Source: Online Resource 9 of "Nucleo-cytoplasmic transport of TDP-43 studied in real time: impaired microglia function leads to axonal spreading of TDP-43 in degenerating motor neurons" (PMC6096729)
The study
The authors express fluorescently tagged human TDP-43, a protein deposited in ALS, in spinal motor neurons of living zebrafish larvae (3–5 days old), injure single neurons with a 405-nm UV laser, and follow the protein by confocal imaging, with or without microglia.

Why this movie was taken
It follows one targeted neuron and its axon. It appears to match a figure made after microglia depletion with a PU.1 morpholino; the movie caption does not repeat this. Green is eGFP-tagged wild-type human TDP-43; magenta is mTagBFP, filling motor neuron cytoplasm; both are driven by mnx1. Microglia are not labelled. Top: maximum projection of stacks, with cell body, nucleus and 3D-traced axon path outlined in the pre-UV frame; later frames may show green only. Display intensities were adjusted. Bottom: eGFP grey value (0–60 AU) in segments along the axon path (about 0–41 µm). Scale bar 5 µm. The post-UV clock, apparently hours:minutes, ends at 05:59; frame interval not stated.

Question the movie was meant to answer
Where is the tagged TDP-43 in the cell body and along the axon before and after UV injury, and does this change over time?

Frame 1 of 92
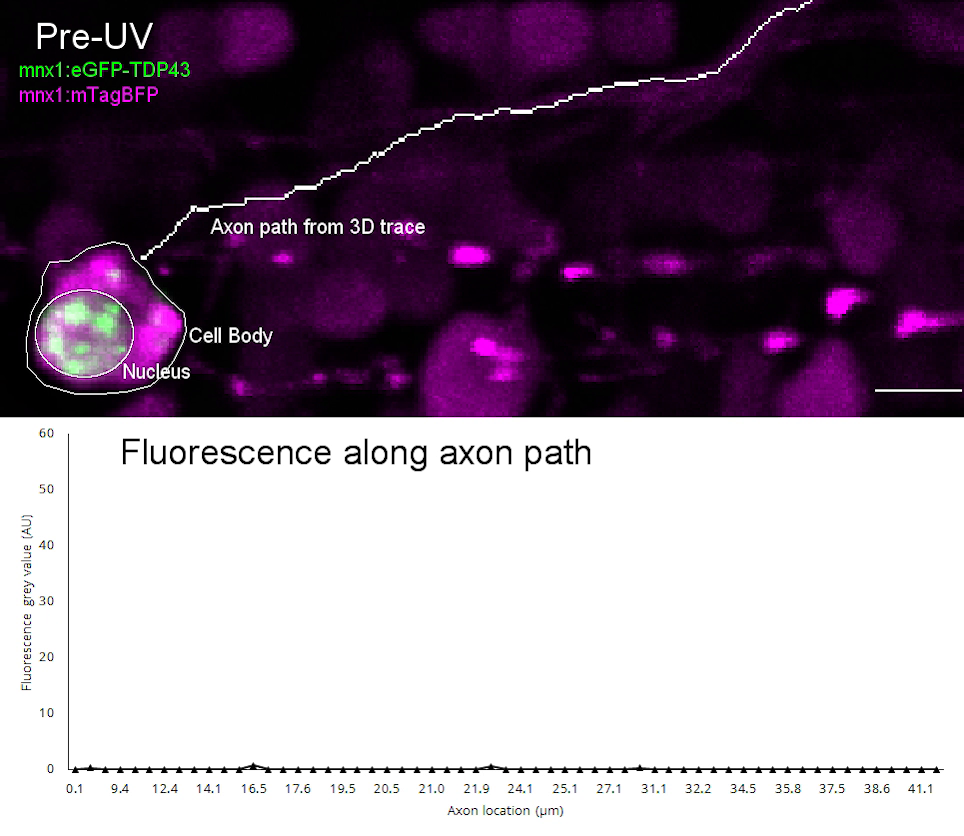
This spinal motor neuron is healthy enough to keep its TDP-43 where the protein normally works, in the nucleus. TDP-43 binds RNA and regulates splicing and transcript stability; in cultured cells active import holds it in the nucleus against passive outward diffusion [PMC5935693], and in other neurons a small share travels along axons in RNA granules [PMC9133736]. In ALS that balance fails, and TDP-43 leaves the nucleus and aggregates in the cytoplasm.

Here eGFP-TDP-43 fills the nucleus unevenly, with several brighter patches over a weaker haze, probably RNA-rich nuclear domains, though overexpression could exaggerate them. The surrounding cytoplasm is packed with mTagBFP and carries much less eGFP, but it is not empty: one small spot lies above the nucleus and two weaker ones lie in the mTagBFP-rich cytoplasm at its side. The axon reads essentially zero along its roughly 41 µm traced path, so any TDP-43 there is below detection at these settings. Neighbouring motor neurons and their beaded neurites contain mTagBFP but no obvious eGFP, which makes this cell the only clear source of tagged protein in view.

The UV laser will now injure this one neuron. The test is whether TDP-43 then escapes the nucleus, enters the axon and stays there, possibly with microglial clearance removed; microglia are unlabelled, so their absence cannot be checked here.

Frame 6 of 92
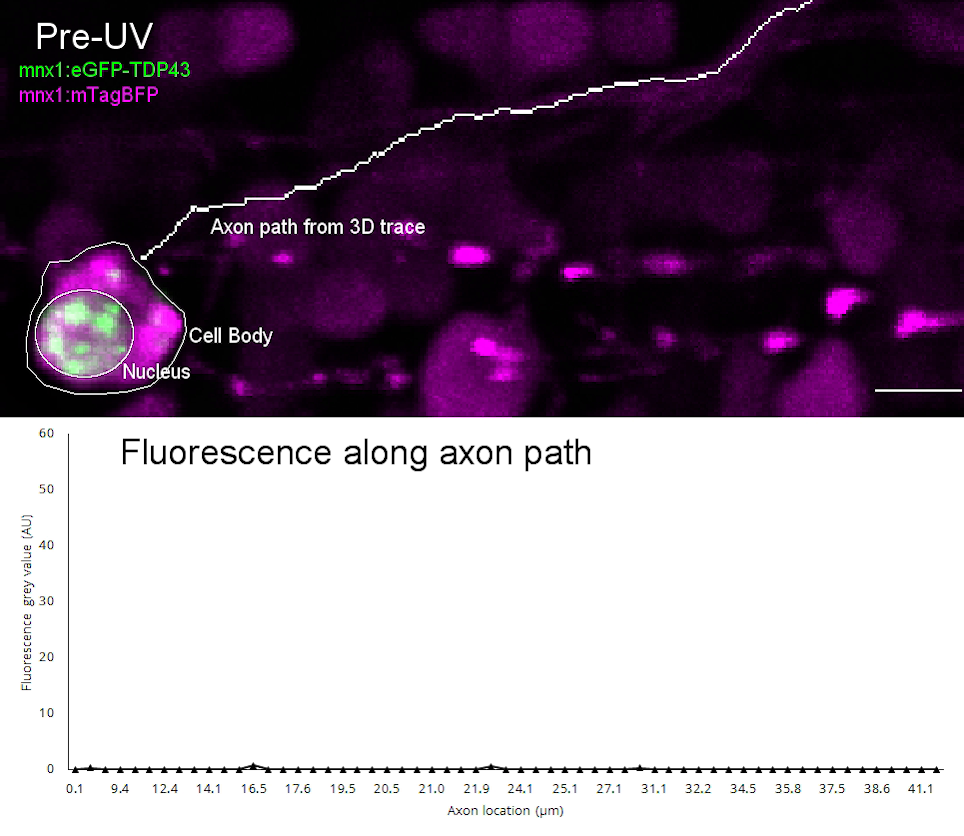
The neuron has not yet been injured, and nothing in it changed: eGFP-TDP-43 sits in the same nuclear patches, the small cytoplasmic spots above and beside the nucleus have not moved, and the axon trace still reads close to zero. Even the tiny bumps in the axon profile repeat exactly, so this is almost certainly one pre-UV stack held on screen rather than a series over time. It therefore gives the starting distribution of TDP-43, but cannot show whether the nuclear patches are stable or exchanging protein, or whether the cytoplasmic spots are mobile. A granule passing along the axon between acquisitions would also be missed, so the empty axon is a single-moment baseline for judging any later rise.

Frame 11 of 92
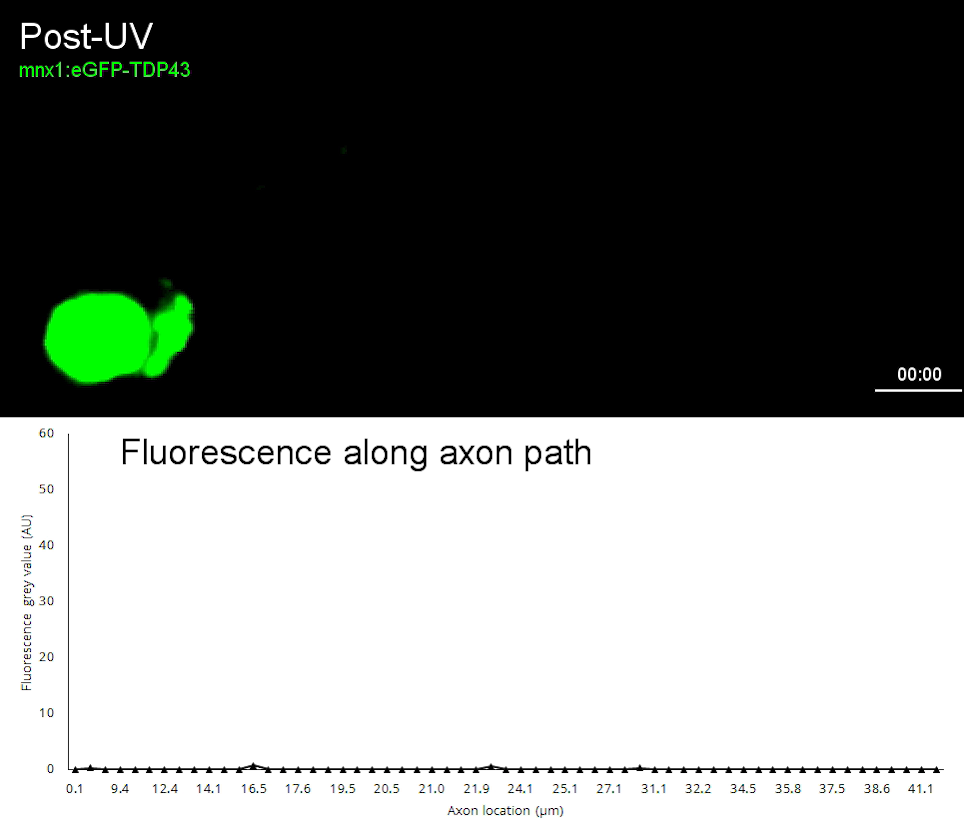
The neuron has now been irradiated, and at the clock's zero most of its TDP-43 still appears to be in the nucleus, with no measurable entry into the axon. The large rounded eGFP mass matches the nucleus in size and place. A second mass, narrowly separated from it, lies in the mTagBFP-rich cytoplasm exactly where two weak eGFP spots lay before UV. The display is now saturated, so that cytoplasmic pool was probably there already and merely looks larger; some added leakage from an injured nucleus cannot be excluded. Saturation also hides whether the nuclear patches survive. The spot above the nucleus is gone, and since it was brighter than the side spots that now saturate, it has probably moved, dispersed or been lost to the laser rather than dropped below detection, although a different focus or orientation could hide it.

A faint wisp near the axon's origin and two barely visible specks farther out hint at traces of TDP-43 in the axon. The plot repeats the pre-UV profile exactly, so the curve I called a pre-UV baseline may really be this first post-UV measurement.

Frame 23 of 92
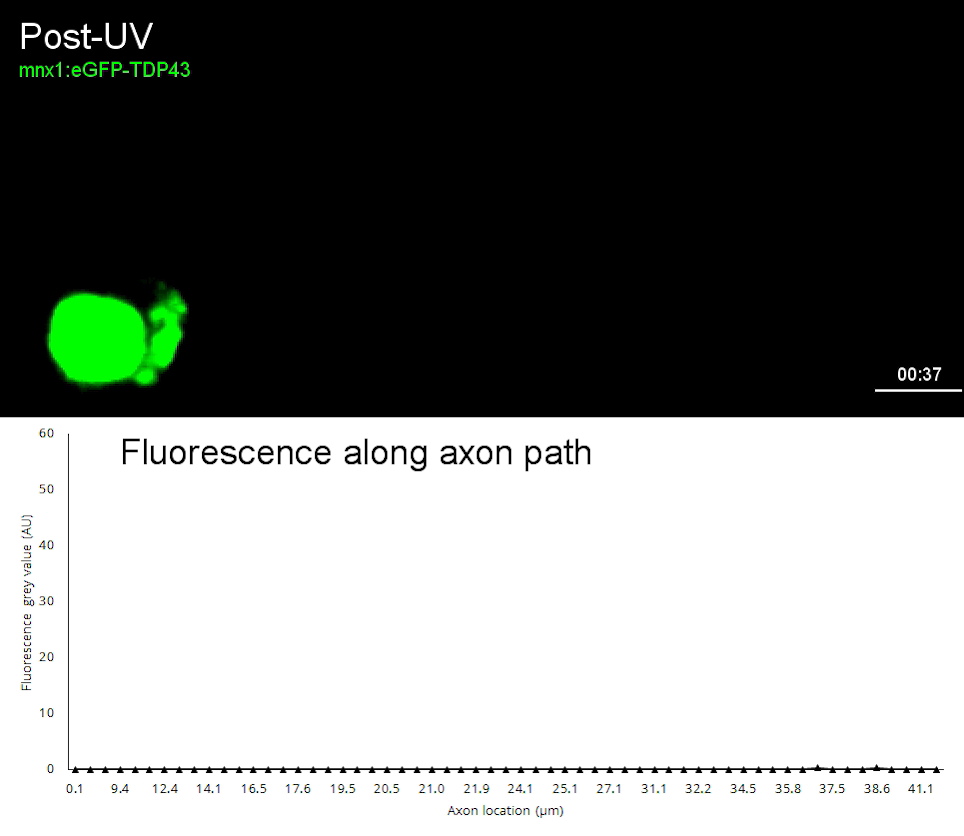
Over the first 37 minutes after irradiation the neuron keeps most of its TDP-43 in the nucleus, while the smaller pool beside it, probably in the cytoplasm, becomes less uniform. That pool was a nearly continuous band through 00:18; by 00:28 it had split into lobes, and it is still lumpy at 00:37, with a separate blob at its lower end. Two discrete spots lay there before UV, so part of this may be old structure becoming visible; otherwise the protein may be condensing into clumps, or injured cytoplasm may be reorganizing around swollen organelles that exclude it. Without the mTagBFP channel these cannot be separated. A faint eGFP fringe over the nucleus at 00:28 is mostly gone by 00:37, so it is not evidence of sustained leakage, and the nuclear outline varies without a steady trend.

The axon still holds no measurable, lasting TDP-43. Bumps of about 1 AU or less change position at each profile update, and the specks I read as possible axonal traces have vanished, so noise now seems likelier. Granules moving at typical axonal transport speeds could still pass unseen between images about five minutes apart.

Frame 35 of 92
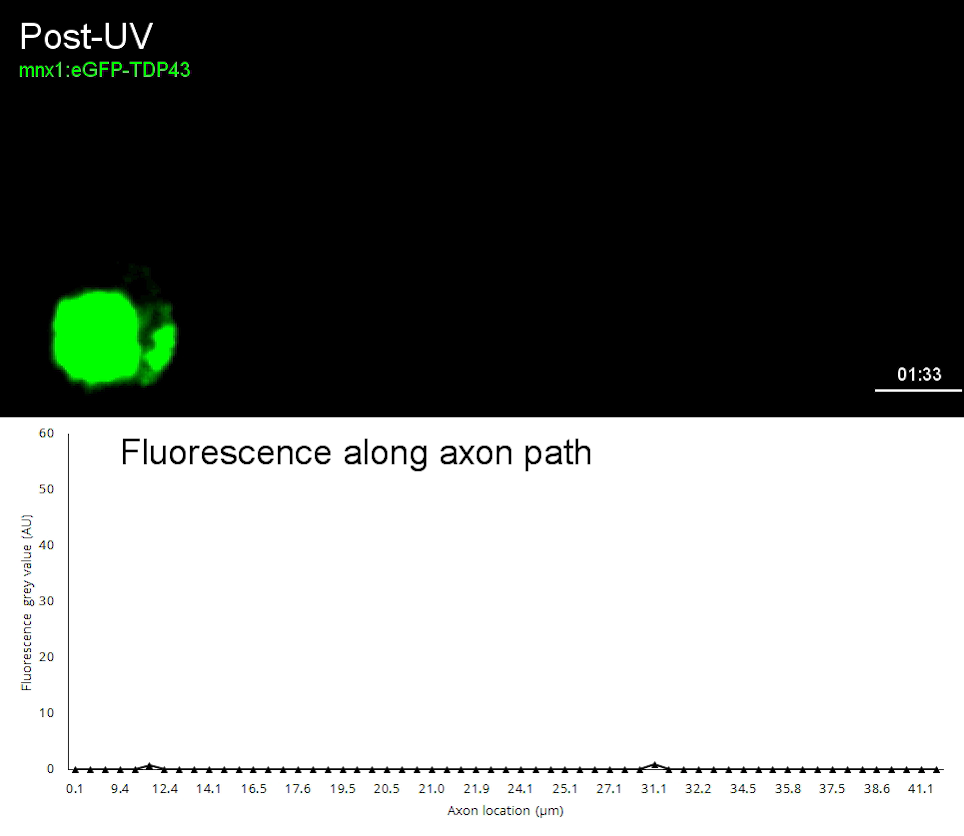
The injured neuron is losing concentrated TDP-43 from its probable cytoplasmic pool, while its nucleus stays densely filled. The upper lobe merges with the main clump by 00:51 and stands out again only briefly near 01:10; the lower blob shrinks to a small remnant and is indistinct by 01:33. By then one bright clump, about two fifths smaller in area than the main lobe at 00:46, remains within dimmer eGFP. This argues against steady growth into larger aggregates so far. The clumps may be dispersing, moving or merging; degradation, re-import into the nucleus and bleaching could also dim the pool, and nuclear saturation hides any matching gain or loss there.

The nucleus looks modestly narrower but no shorter, which could reflect early shrinkage or a change in orientation. Very faint eGFP wisps recur just above the cell body from 01:05 onward, hinting at a sparse cytoplasmic or released pool.

The axon shows no lasting entry. One segment near 17 µm reads about 2, 1 and 1 AU from 00:56 to 01:14, then returns to baseline: possibly a briefly paused granule, but too weak to separate from noise.

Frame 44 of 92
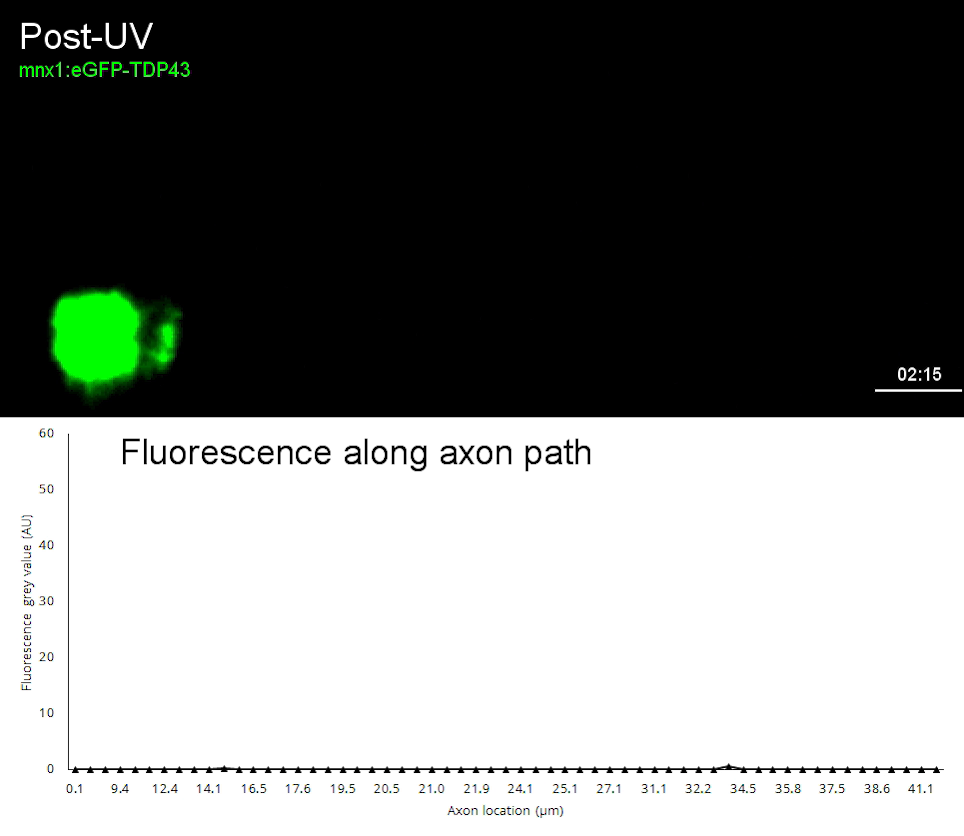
The injured neuron keeps losing concentrated TDP-43 from its probable cytoplasmic pool. The remaining bright clump holds through 01:47, shrinks between 01:52 and 02:01, and by 02:15 is reduced to two small spots in dim eGFP. This further weakens the idea of stable aggregates growing there, and fits dispersal, degradation or nuclear import. The nuclear mass stays saturated without clear shrinkage, so bleaching or a small nuclear loss could go unseen.

From 02:01 a faint eGFP fringe persists along the opposite side of the nucleus from the wisps, which have faded. TDP-43 may be spreading through the cytoplasm or beginning to leave the nucleus, but cell rotation or a focus shift could redistribute signal similarly.

The axon still shows only shifting bumps of about 1 AU. Its profile is refreshed only about every nine minutes, half as often as the images, so a granule's brief passage could easily be missed.

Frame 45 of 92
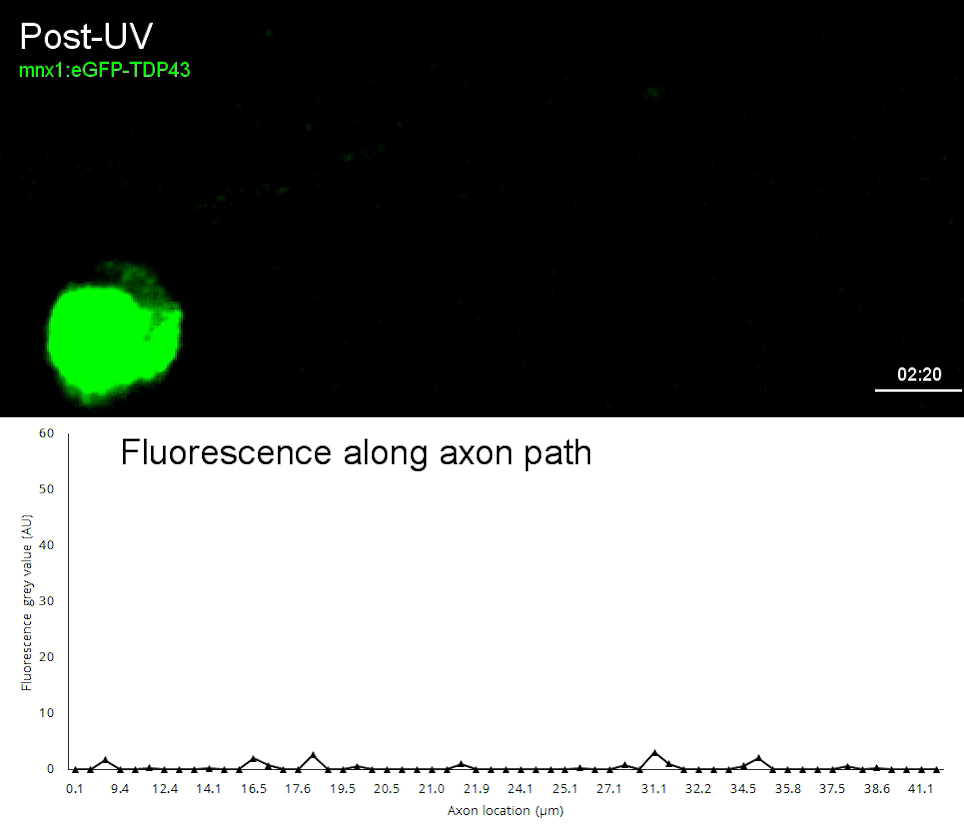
The neuron now shows abundant TDP-43 beside its nucleus again, but this abrupt return probably reflects better detection more than a burst of release. Within five minutes the dim pool with two spots becomes a saturated mass joined to the nucleus except for a narrow cleft, and a weaker eGFP haze caps the cell above. A nuclear envelope rupture could spill TDP-43 this fast, and saturation would hide the matching nuclear loss. However, the nuclear edge also widens and faint speckle appears across tissue that was black before, far from the cell, as expected from a gain or laser change; refocusing may add to it. My earlier reading of declining cytoplasmic TDP-43 as dispersal, degradation or import is therefore weakened; focus drift or bleaching may explain much of it.

The axon does contain a little TDP-43: eGFP along its course is roughly ten times that of a parallel strip of tissue, in spots rather than a continuous fill, perhaps granules. The profile shows separate peaks of about 2–3 AU near 9, 16, 18, 31 and 35 µm. Because detection improved at the same step, this protein may have been there earlier, and its entry cannot be dated to this interval.

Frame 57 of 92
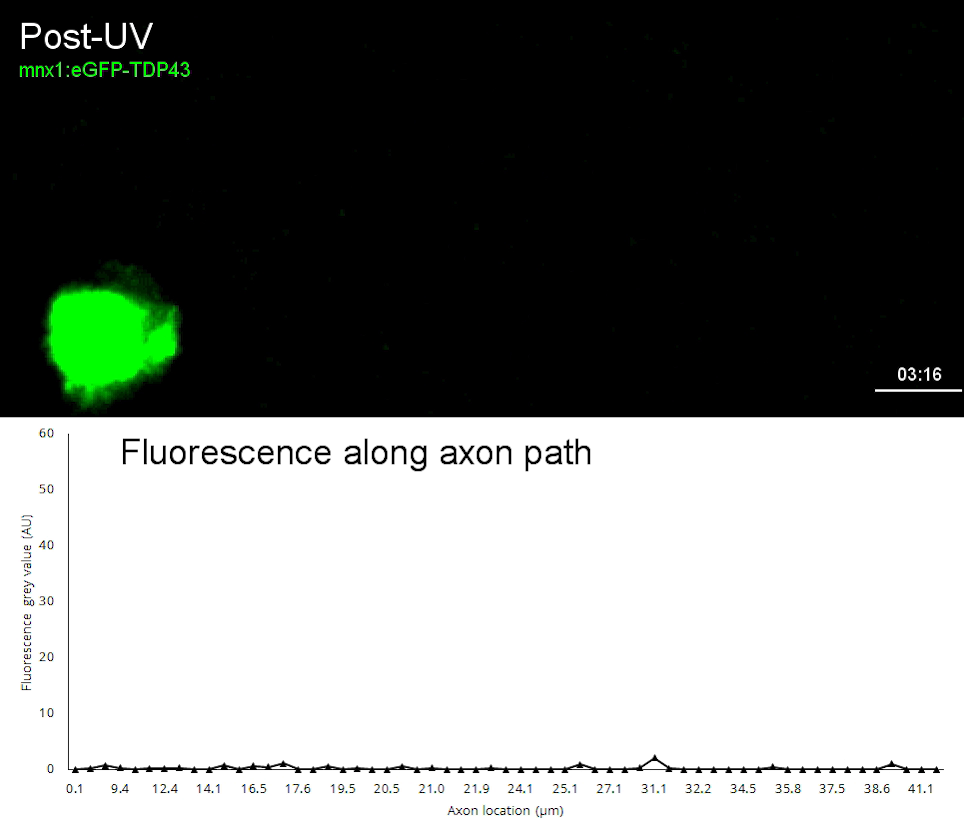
The injured neuron still holds most of its TDP-43 in the nucleus, while the pool beside it, presumably cytoplasmic, dims again and contracts. The broad mass at 02:20 becomes a rounded clump by 02:57 and a smaller wedge by 03:16, and the haze capping the cell weakens. The faint speckle that appeared across the surrounding tissue at 02:20 has not gone away, which favours a lasting gain or laser change at that step, followed by renewed bleaching or drift, over a single release and clearance of protein. Real dispersal, degradation or re-import could still contribute.

The axon's small TDP-43 content fades too. From 02:20 to 02:38 the signal along its course stays several times above a parallel strip of tissue, with two specks holding their places, which fits stationary TDP-43, perhaps paused granules. By 03:16 it is barely above background. The profile reaches about 5 AU near 17 µm at 02:29 and near 14 µm at 03:06, but the scattered peaks form no consistent track and mostly flatten. Progressive axonal filling is not evident.

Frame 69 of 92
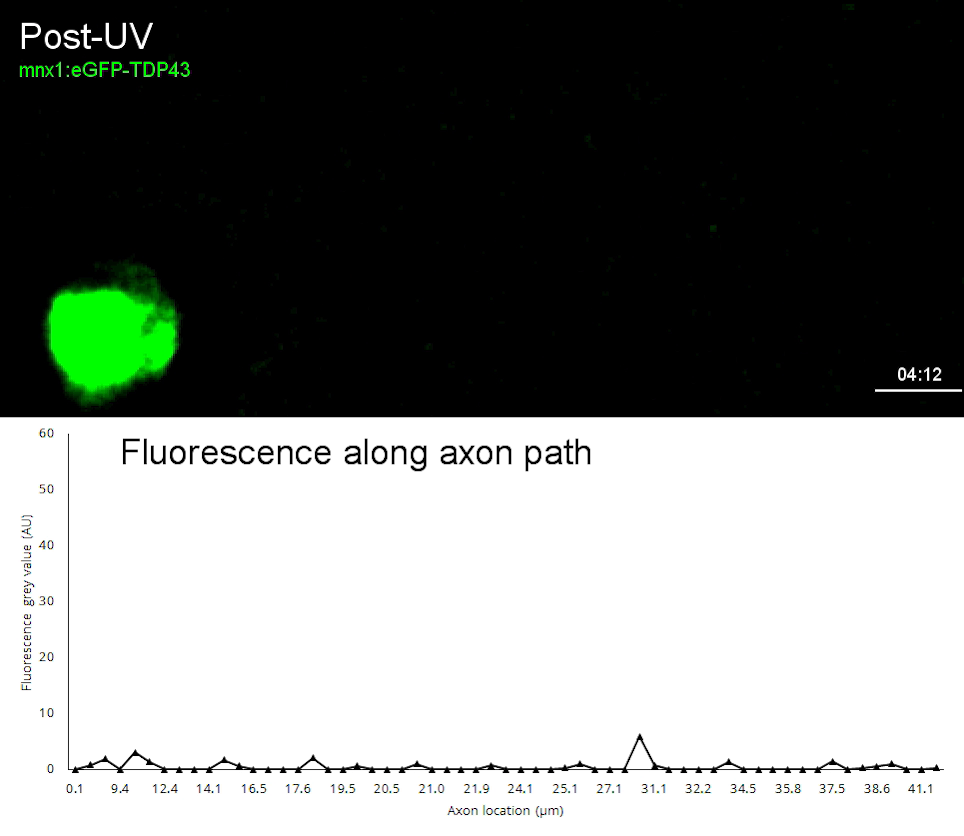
The injured neuron still keeps most of its TDP-43 in the nucleus, but the neighbouring pool has stopped shrinking. The wedge left at 03:16 is lumpy by 03:34, then broadens and joins the nucleus along its lower side by 03:53, leaving a dim notch that persists to 04:12. The notch could be cytoplasm or a swollen organelle that excludes TDP-43. Continuous bleaching, which I invoked for the earlier decline, cannot explain this partial recovery; slow protein redistribution, cell movement or small focus changes could. The haze capping the cell persists, so a dilute cytoplasmic pool is likelier than a passing leak.

The axon is not filling visibly, but a trace of TDP-43 seems to be returning: signal along its course averages about twice that of a parallel strip of tissue, with most of the excess after 03:34. A signal of about 2–3 AU recurs near 8 µm, dipping at 03:53, and may be sparse TDP-43 in the proximal axon. Farther out, peaks reach about 7 AU near 30 µm at 03:34, vanish, then return there at 04:12. That could be a recurrent pause site for granules, but noise fits as well.

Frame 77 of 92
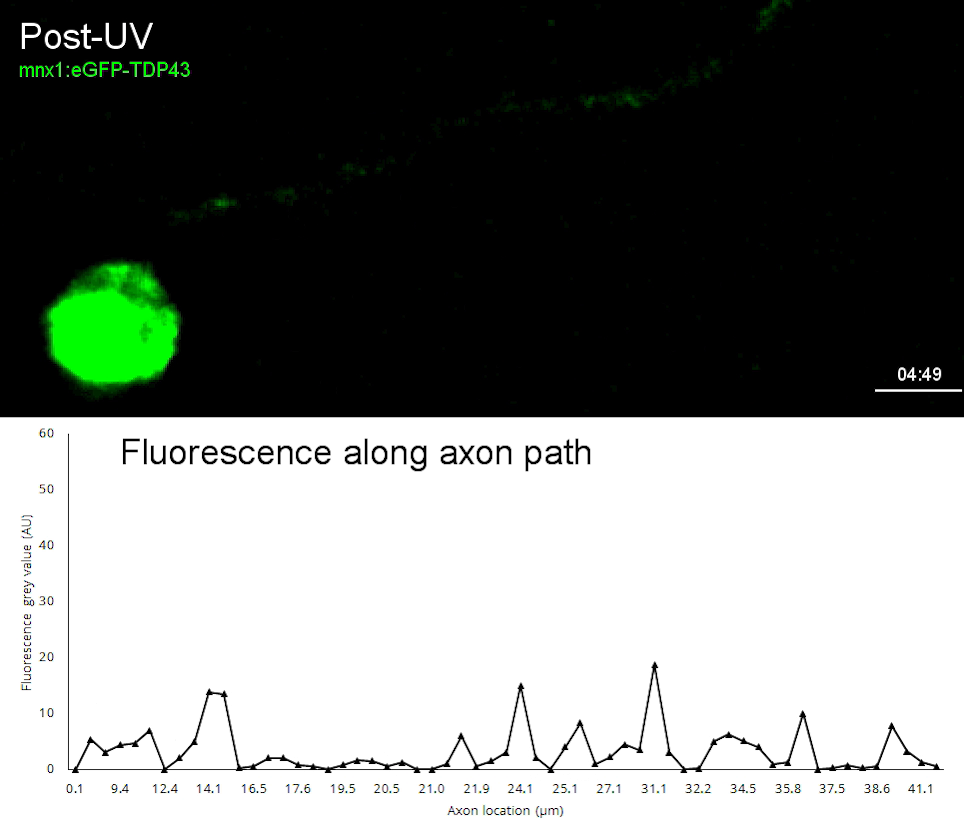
The injured neuron now sends substantial TDP-43 into its axon, the first strong entry in this movie. Weak signal along the axon's course grows slowly through 04:40, while the cytoplasmic haze capping the nucleus brightens slightly; then both accelerate. By 04:44 the cap is brighter and faint spots trace the axon, whose signal has more than doubled in five minutes. By 04:49 it has more than tripled again, the spots form a broken line along most of the axon, and the profile peaks at about 14 AU near 14–15 µm, 15 near 24 and 19 near 31. Unlike at 02:20, the speckle in the surrounding tissue does not rise with it, so a gain change is unlikely, although a focus shift could contribute.

The cell body also rounds up and its dim notch partly fills. Probably the nuclear barrier or import is failing and TDP-43 is spilling into the cytoplasm, but saturation hides any nuclear loss. Near and far segments brighten with no resolved front; diffusion or fast transport could cover 40 µm within five minutes. The patchiness may reflect granules, axonal swellings or weak signal.

